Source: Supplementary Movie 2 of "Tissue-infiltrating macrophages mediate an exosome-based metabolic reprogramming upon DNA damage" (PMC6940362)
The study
The authors use mice in which the DNA repair gene Ercc1 is deleted in macrophages and related cells through Lys2-Cre (Er1F/-), and compare them with Er1F/+ controls. They ask how unrepaired DNA damage affects macrophages and what these cells release.

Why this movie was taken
It is one of two live recordings of control Er1F/+ macrophages, to be compared with recordings of Er1F/- cells. The cells are bone marrow-derived macrophages grown in culture, transiently expressing CD9-GFP (green; CD9 is a marker associated with extracellular vesicles) and imaged 24 h after transfection at 37 °C. Blue is probably a DNA stain, but the paper does not name the second channel for the live imaging. Single panel, confocal; z-stacks of 3-4 sections with two channels were acquired. 10 frames; the frame interval is missing from the methods, and no clock or scale bar is visible in the frames supplied.

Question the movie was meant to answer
How do the CD9-GFP signal and the shape of the cell behave over time in a control macrophage?

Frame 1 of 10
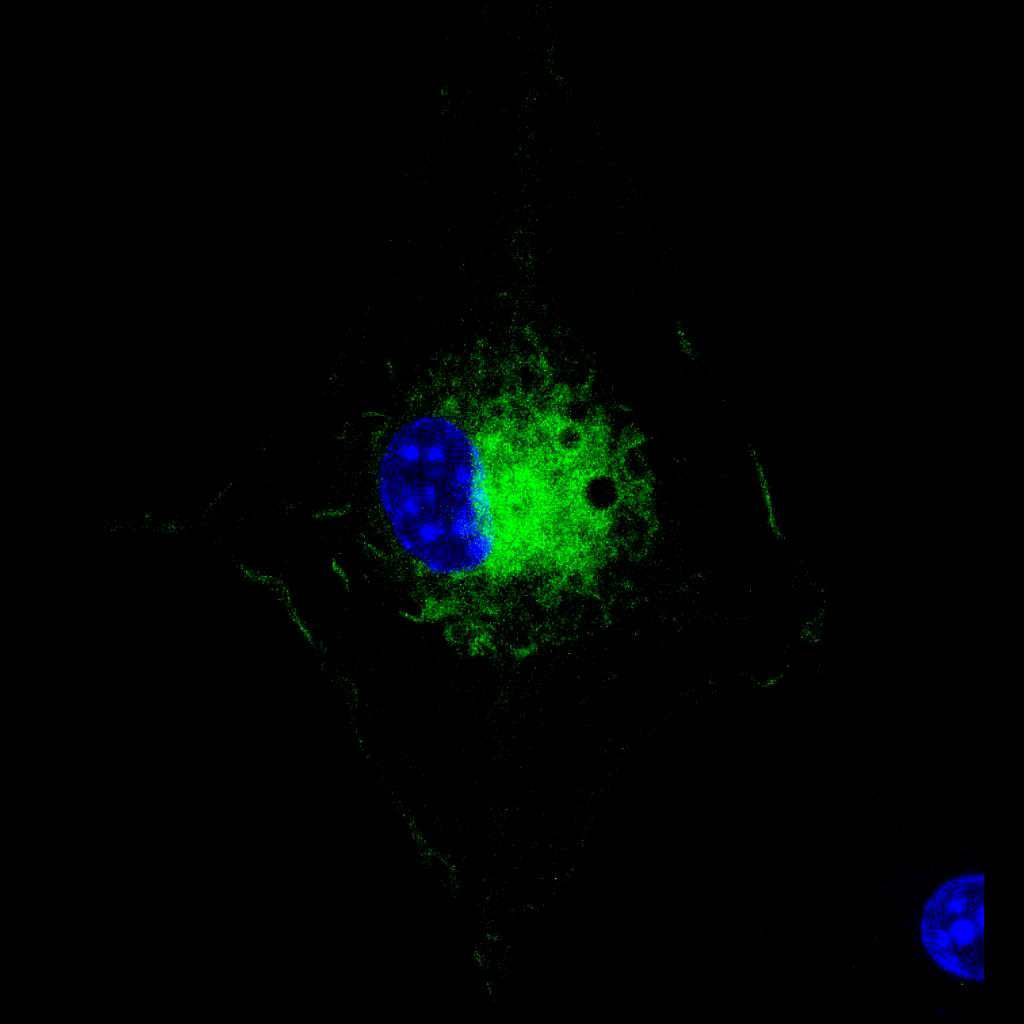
A control macrophage, with Ercc1 still functional, is spread on the dish and holds most of its CD9-GFP inside the cell. CD9 is a four-span membrane protein: in other cells it is made at the ER, passes through the Golgi to the plasma membrane, and is internalised into endosomes, from which some can leave on exosomes; it can also leave on vesicles budding from the surface. The experiment asks how this CD9 pool and the cell's shape behave when DNA repair is intact, as a baseline for Er1F/- cells.

Here CD9-GFP is densest beside the flattened face of an off-centre nucleus, probably where Golgi and recycling endosomes gather around the centrosome, although overexpression 24 h after transfection may exaggerate this pool. Around it, the signal loosens into a mesh with short, curved tubules. Round, CD9-poor vacuoles within it could be macropinosomes, other large endosomes or lipid droplets. Faint CD9 lines trace stretches of the cell edge, outlining a broad, thin cell with tapering corners, so some CD9 has reached the surface. The nucleus is smooth and intact, with the bright chromocentres typical of mouse cells. A neighbouring nucleus lacks surrounding CD9-GFP, so that cell is probably untransfected. One frame cannot show release.

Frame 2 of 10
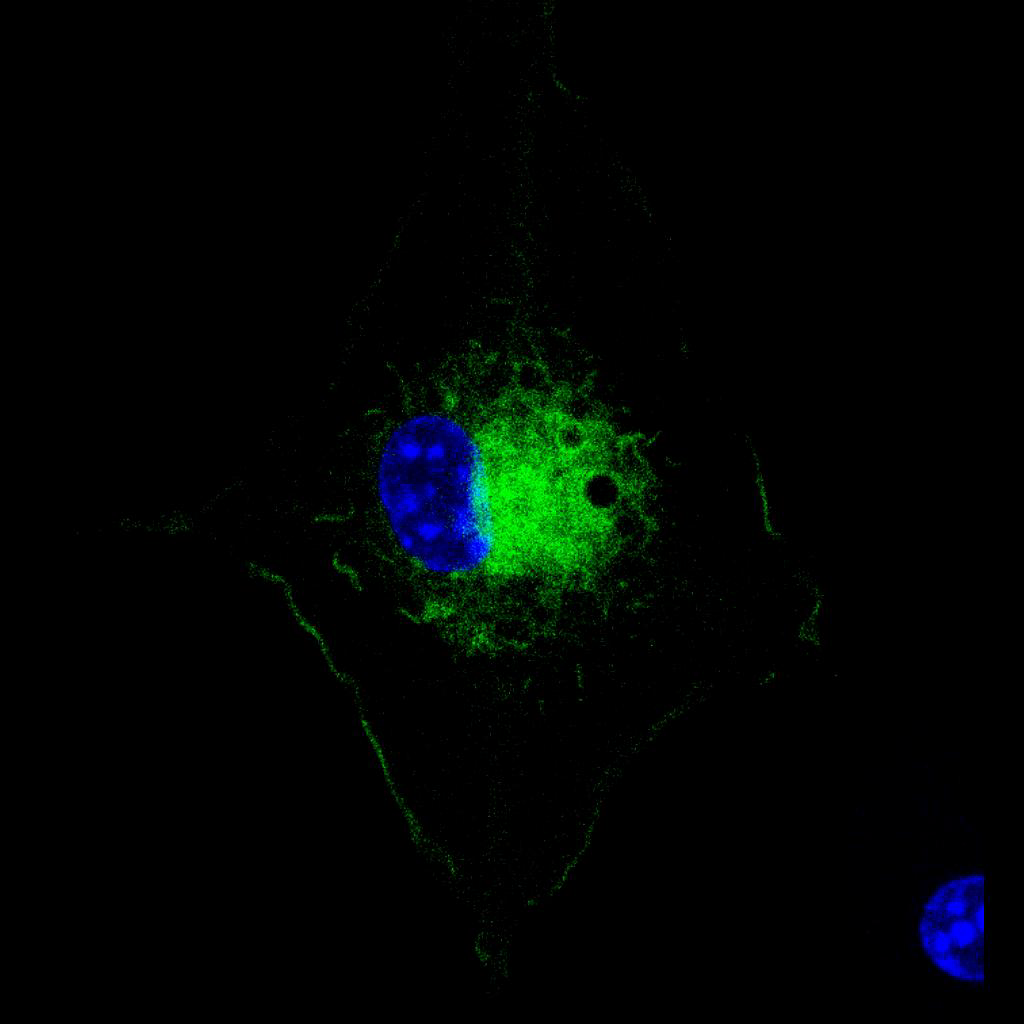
The macrophage keeps its central CD9 store in place while the membranes around it rearrange. The dense pool still sits against the flattened side of the nucleus, and the two most distinct vacuoles have barely moved or changed size, so neither fusion nor emptying is evident there.

The periphery is livelier. A curved CD9 tubule on the other side of the nucleus persists but bends and looks longer, the tubules at the pool's outer margin take new shapes, and short CD9 rods appear beyond its lower border. These are probably endosomal or recycling carriers moving along microtubules, though rods could also have entered the optical section.

CD9 now traces the lower cell margins more continuously, while a short upper segment fades. Edge ruffling or tilting into focus explains this mix more simply than delivery of new CD9 to the surface. The margins shift only slightly, so the cell stays spread with its corners extended, and no CD9 is seen leaving it.

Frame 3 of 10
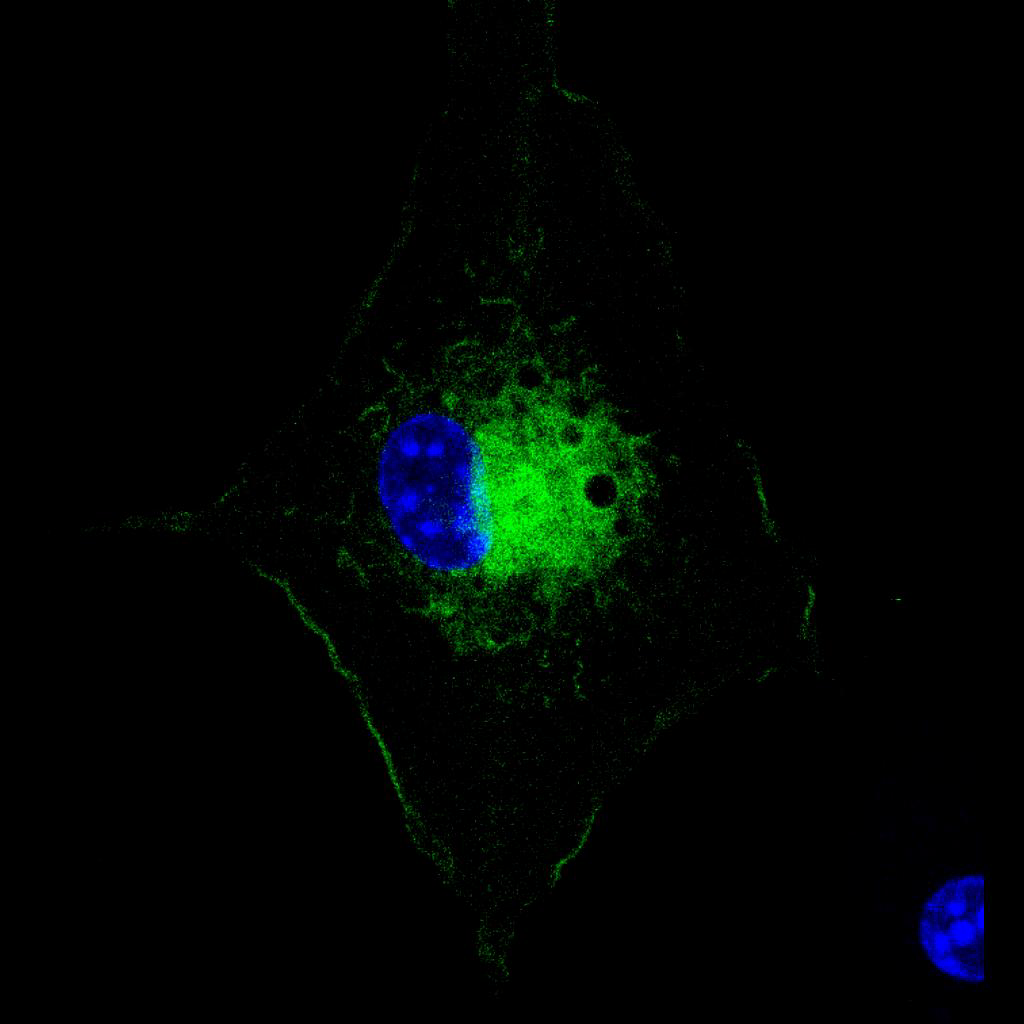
The macrophage's thin outer sheet comes into view while the main CD9 store stays against the nucleus. Diffuse CD9 across the periphery roughly doubles from frame 2, both toward the long upper extension and below the store, so the whole spread outline can now be traced. The store is no dimmer, and CD9 also starts to speckle the lower part of the nuclear area. A shift of the optical section toward the cell's thin surface membrane explains this broad, simultaneous gain more simply than rapid delivery of CD9 to the surface.

On the side facing the upper extension, short tubules and hooks are more numerous, and a faint rod already there has become distinct. The curved tubule on the far side of the nucleus has broken into a diffuse patch and the straight rod near it has largely gone, while the rod below the pool persists but has become wavy. This mixture suits flexible endosomal carriers that move, bend and perhaps divide, with some entering or leaving the section.

The largest vacuole is unchanged; smaller ones look clearer, but new formation cannot be claimed. One tiny CD9-channel speck appears outside the right edge; it could be a drifting vesicle, debris or noise, and its release was not seen.

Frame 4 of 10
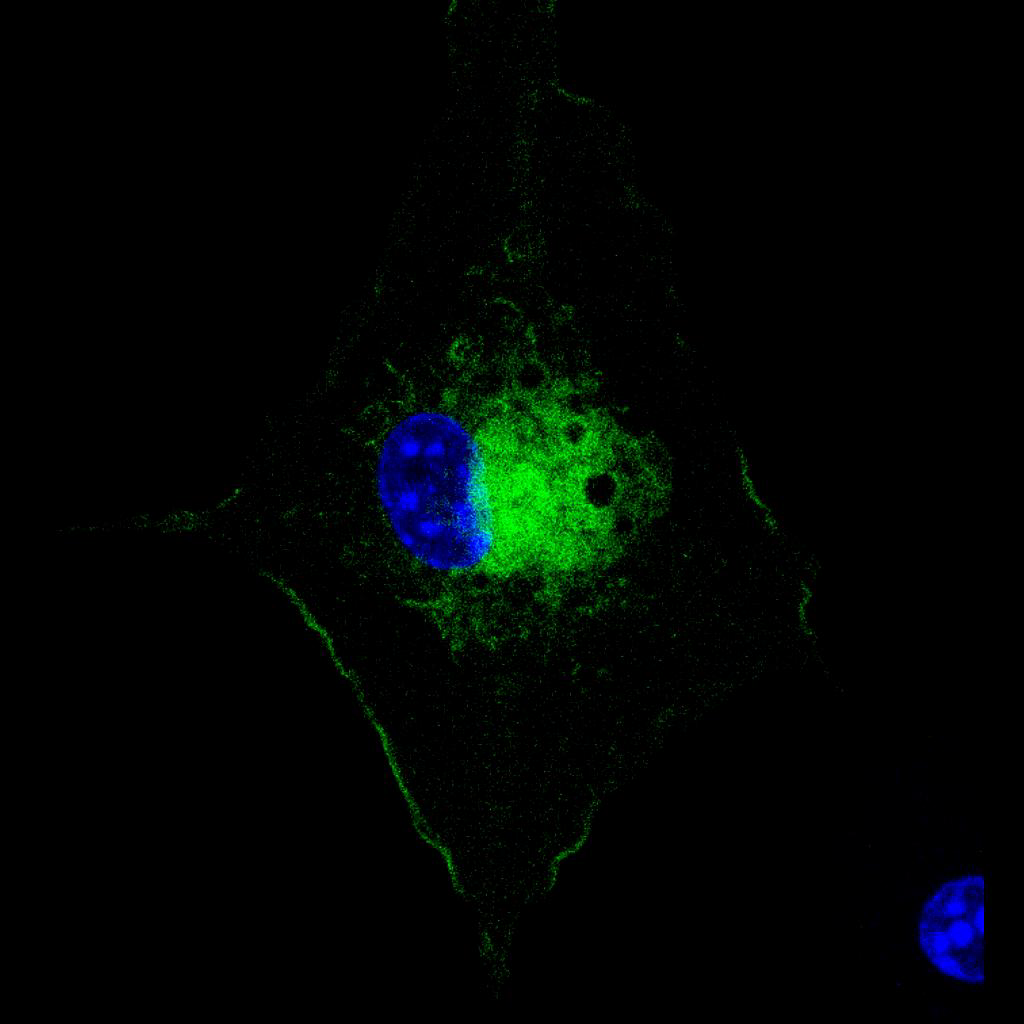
The macrophage extends part of its CD9 membrane network outward while the dense store stays beside the nucleus. Beyond the largest vacuole, where frame 3 had only a ragged fringe, CD9 now fills a broad lobe with a rounded outer margin. A membrane sheet or mesh, perhaps ER carrying newly made CD9-GFP or clustered endosomes, has probably spread there, although membrane from another depth could have entered the section. The lobe ends well short of the cell edge, so it shows internal rearrangement rather than secretion.

Toward the upper extension, a straight rod has bowed and an arched tubule near the nucleus now appears as a small ring, consistent with flexible carriers curling. The wavy rod below the pool is reduced to a short fragment. The upper left margin has faded while the lower margins stay distinct, so its earlier gain was not lasting surface delivery. The vacuoles and spread outline persist. The speck outside the cell is gone, leaving no evidence of release.

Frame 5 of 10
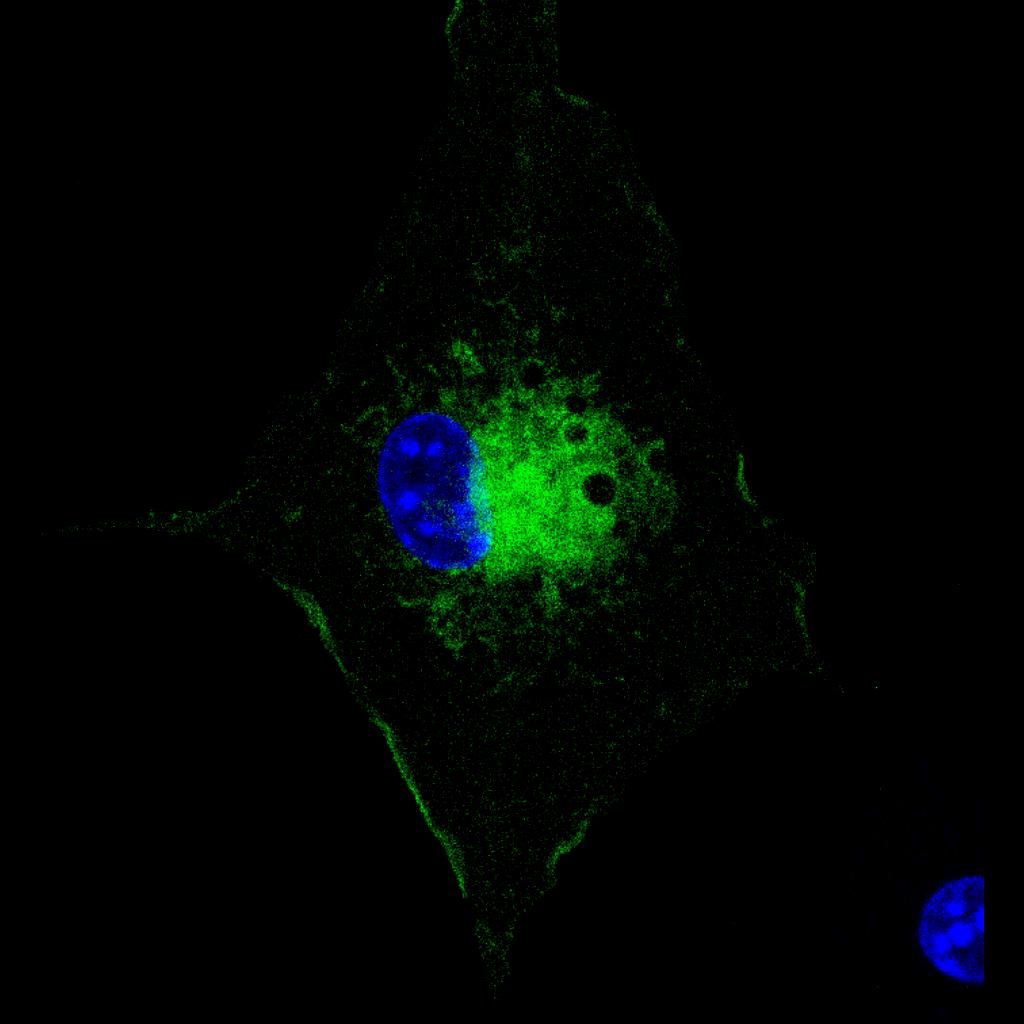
The macrophage keeps remodelling its outer CD9 membranes without visibly exporting its central store, which still sits against the intact nucleus. The lobe beyond the largest vacuole persists, so it was more than a one-frame flicker, but its smooth margin is now notched, with a small hook at its upper corner. That suits a flexible membrane mesh better than a sheet advancing steadily toward the cell edge.

The small ring near the nucleus has become a compact, bent patch. Beside the top of the nucleus, curved tubules that were already there in frame 3 form a loop, whereas the tubule that once lay on the nucleus's far side has not returned; membranes therefore persist for different times in different places. Below the pool, CD9 forms a stubby projection and a denser cluster, with faint strands farther out. Carriers are probably bending, clustering and moving along microtubules, though some may have changed depth. One small vacuole is clearer, but the largest is unchanged.

CD9 along the lower left margin is now uneven, broad in one stretch and thin in the next, probably reflecting local ruffling or edge tilt. The cell remains spread, and no release is seen.

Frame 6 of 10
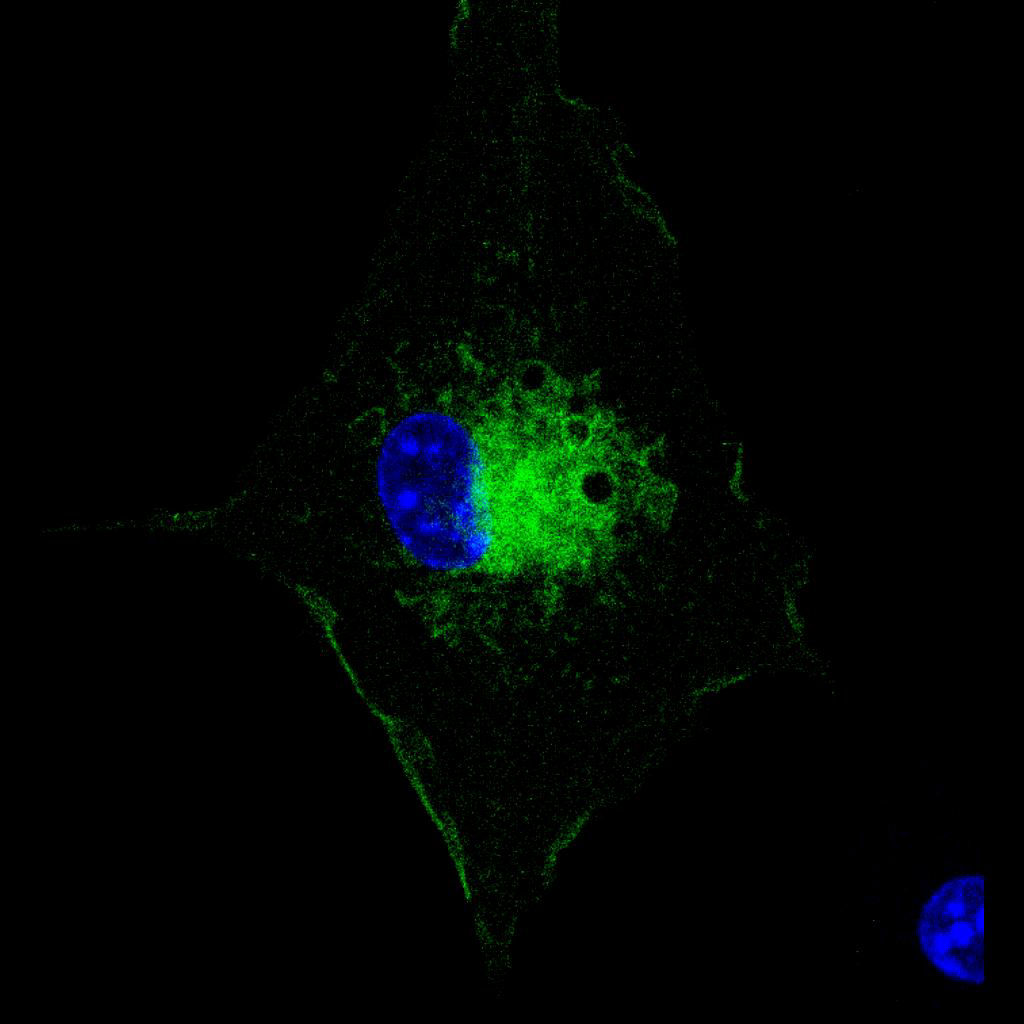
The macrophage's surface membrane is now the most active part of the cell, while the central CD9 store stays beside the nucleus. Along the lower left margin, a thin stretch of edge has widened into a flap of CD9 membrane that bulges toward the cell interior. This suits a ruffle folding back over the cell, a common behaviour in macrophages that can lead to macropinocytosis, but no closed vesicle forms here. CD9 also newly traces a curled stretch of the upper right margin and a short stretch of the lower right one. Because these gains are patchy and the outline barely moves, local folding or edge tilt explains them better than a burst of delivery from the store.

Inside, the lobe beyond the largest vacuole persists but has become angular, with a sharper outer border, and the cluster below the pool has loosened into short strands. The uppermost vacuole now has a clearer CD9 rim, perhaps because its limiting membrane carries CD9 or lies better in focus. No release is seen.

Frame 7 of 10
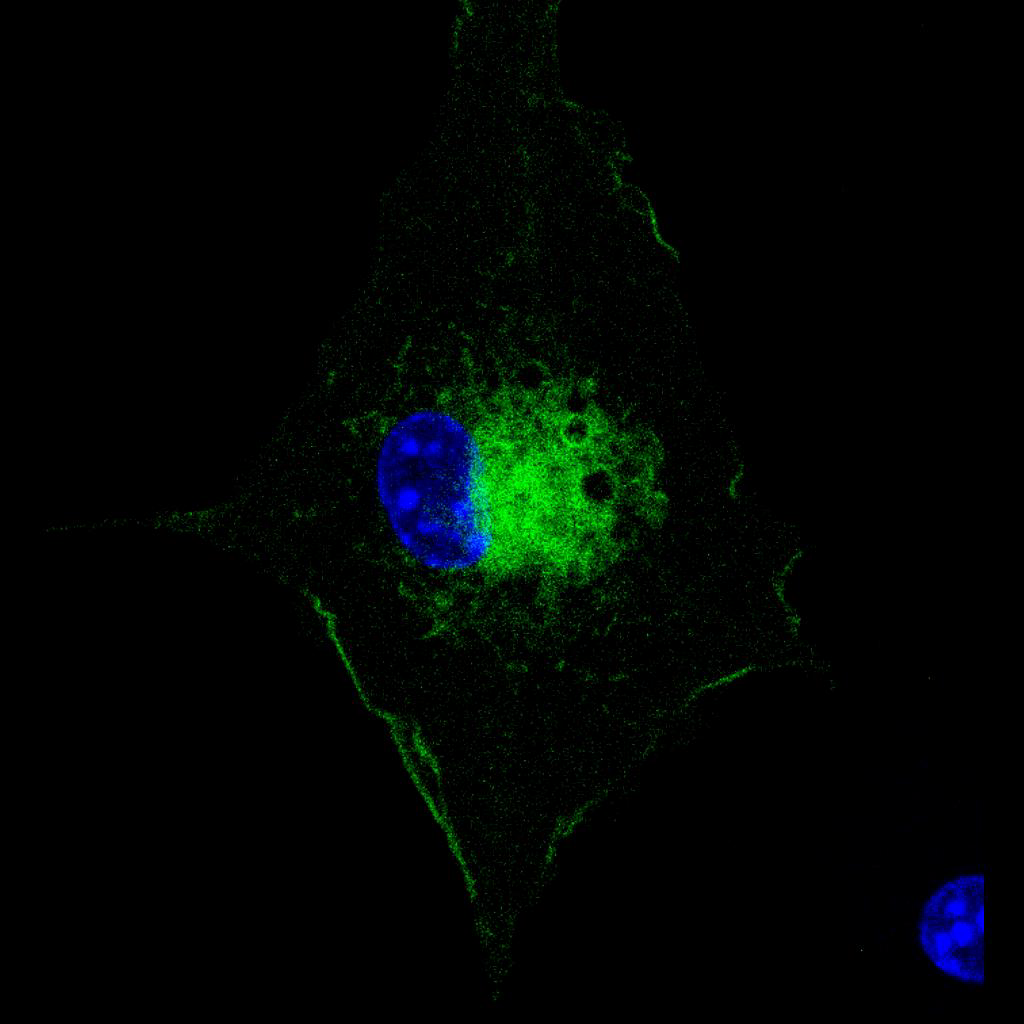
The macrophage's edge is folding and shifting locally while its central CD9 store stays put. The flap on the lower left margin persists, and its inner border is now a distinct CD9 line separated from the cell edge by a dimmer gap. That supports a ruffle, with two membranes seen edge-on, although a closed macropinosome is not evident. A small loop now stands open beside the upper right margin.

Near the right-hand corner, a diffuse stretch has sharpened into an inward-curving arc, and the cell boundary itself has stepped inward there, continuing a slow retreat over the earlier frames. A real local retraction, probably between two adhesions, explains this better than focus alone. The upper left margin bulges outward slightly, so the cell's total spread area is almost unchanged: local loss and gain balance.

Inside, the lobe beyond the largest vacuole has opened into a curved band with a dense knob, as expected of a flexible mesh. Short CD9 fragments stand out farther below the pool, probably carriers, but their direction is unclear. The middle vacuole keeps a CD9 rim, now plainer, which suits an endosome but does not exclude a lipid droplet crowded by CD9 membranes; the uppermost rim has faded. No release is seen.

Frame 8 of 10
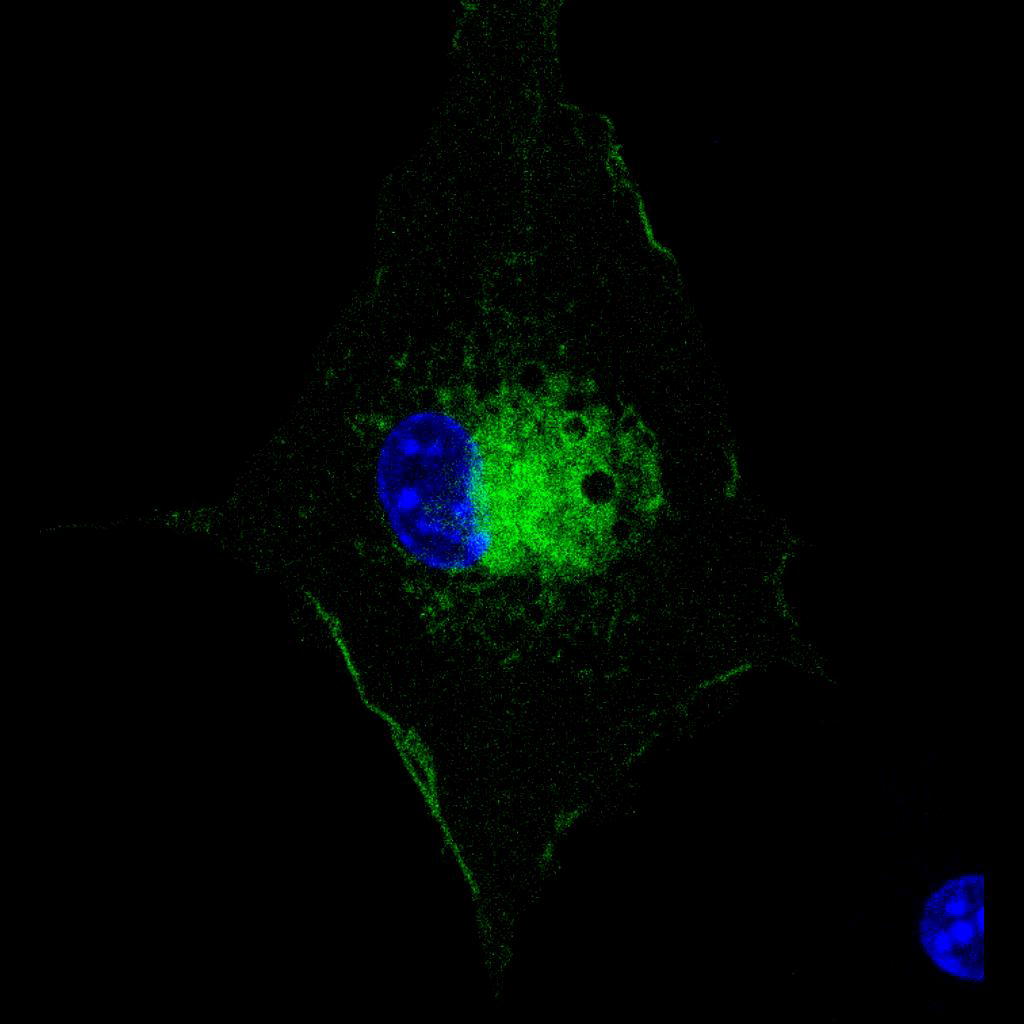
The macrophage is refolding its edge and rearranging the membranes around the CD9 store, which still sits against the nucleus. The lower left flap persists, but CD9 now fills its upper part and the dim gap has narrowed to slits. The ruffle is probably settling against the edge or tilting; no separate macropinosome has pinched off. At the upper right margin, the small loop has given way to a mostly smooth CD9 line, so that fold probably flattened back. The arc near the right corner is fainter but keeps its inward curve, which favours a real concavity in the cell outline. Faint membrane also shows beyond the CD9 line on the lower right, perhaps the start of a thin protrusion.

Beyond the largest vacuole, the curved band now has a slender loop at its upper end and borders small CD9-poor spaces, either vacuoles or gaps in the mesh. The largest vacuole is unchanged in size within the limits of focus. The middle vacuole still has a partial CD9 rim, so an endosome remains plausible, although crowded membranes around a lipid droplet could look similar. No release is seen.

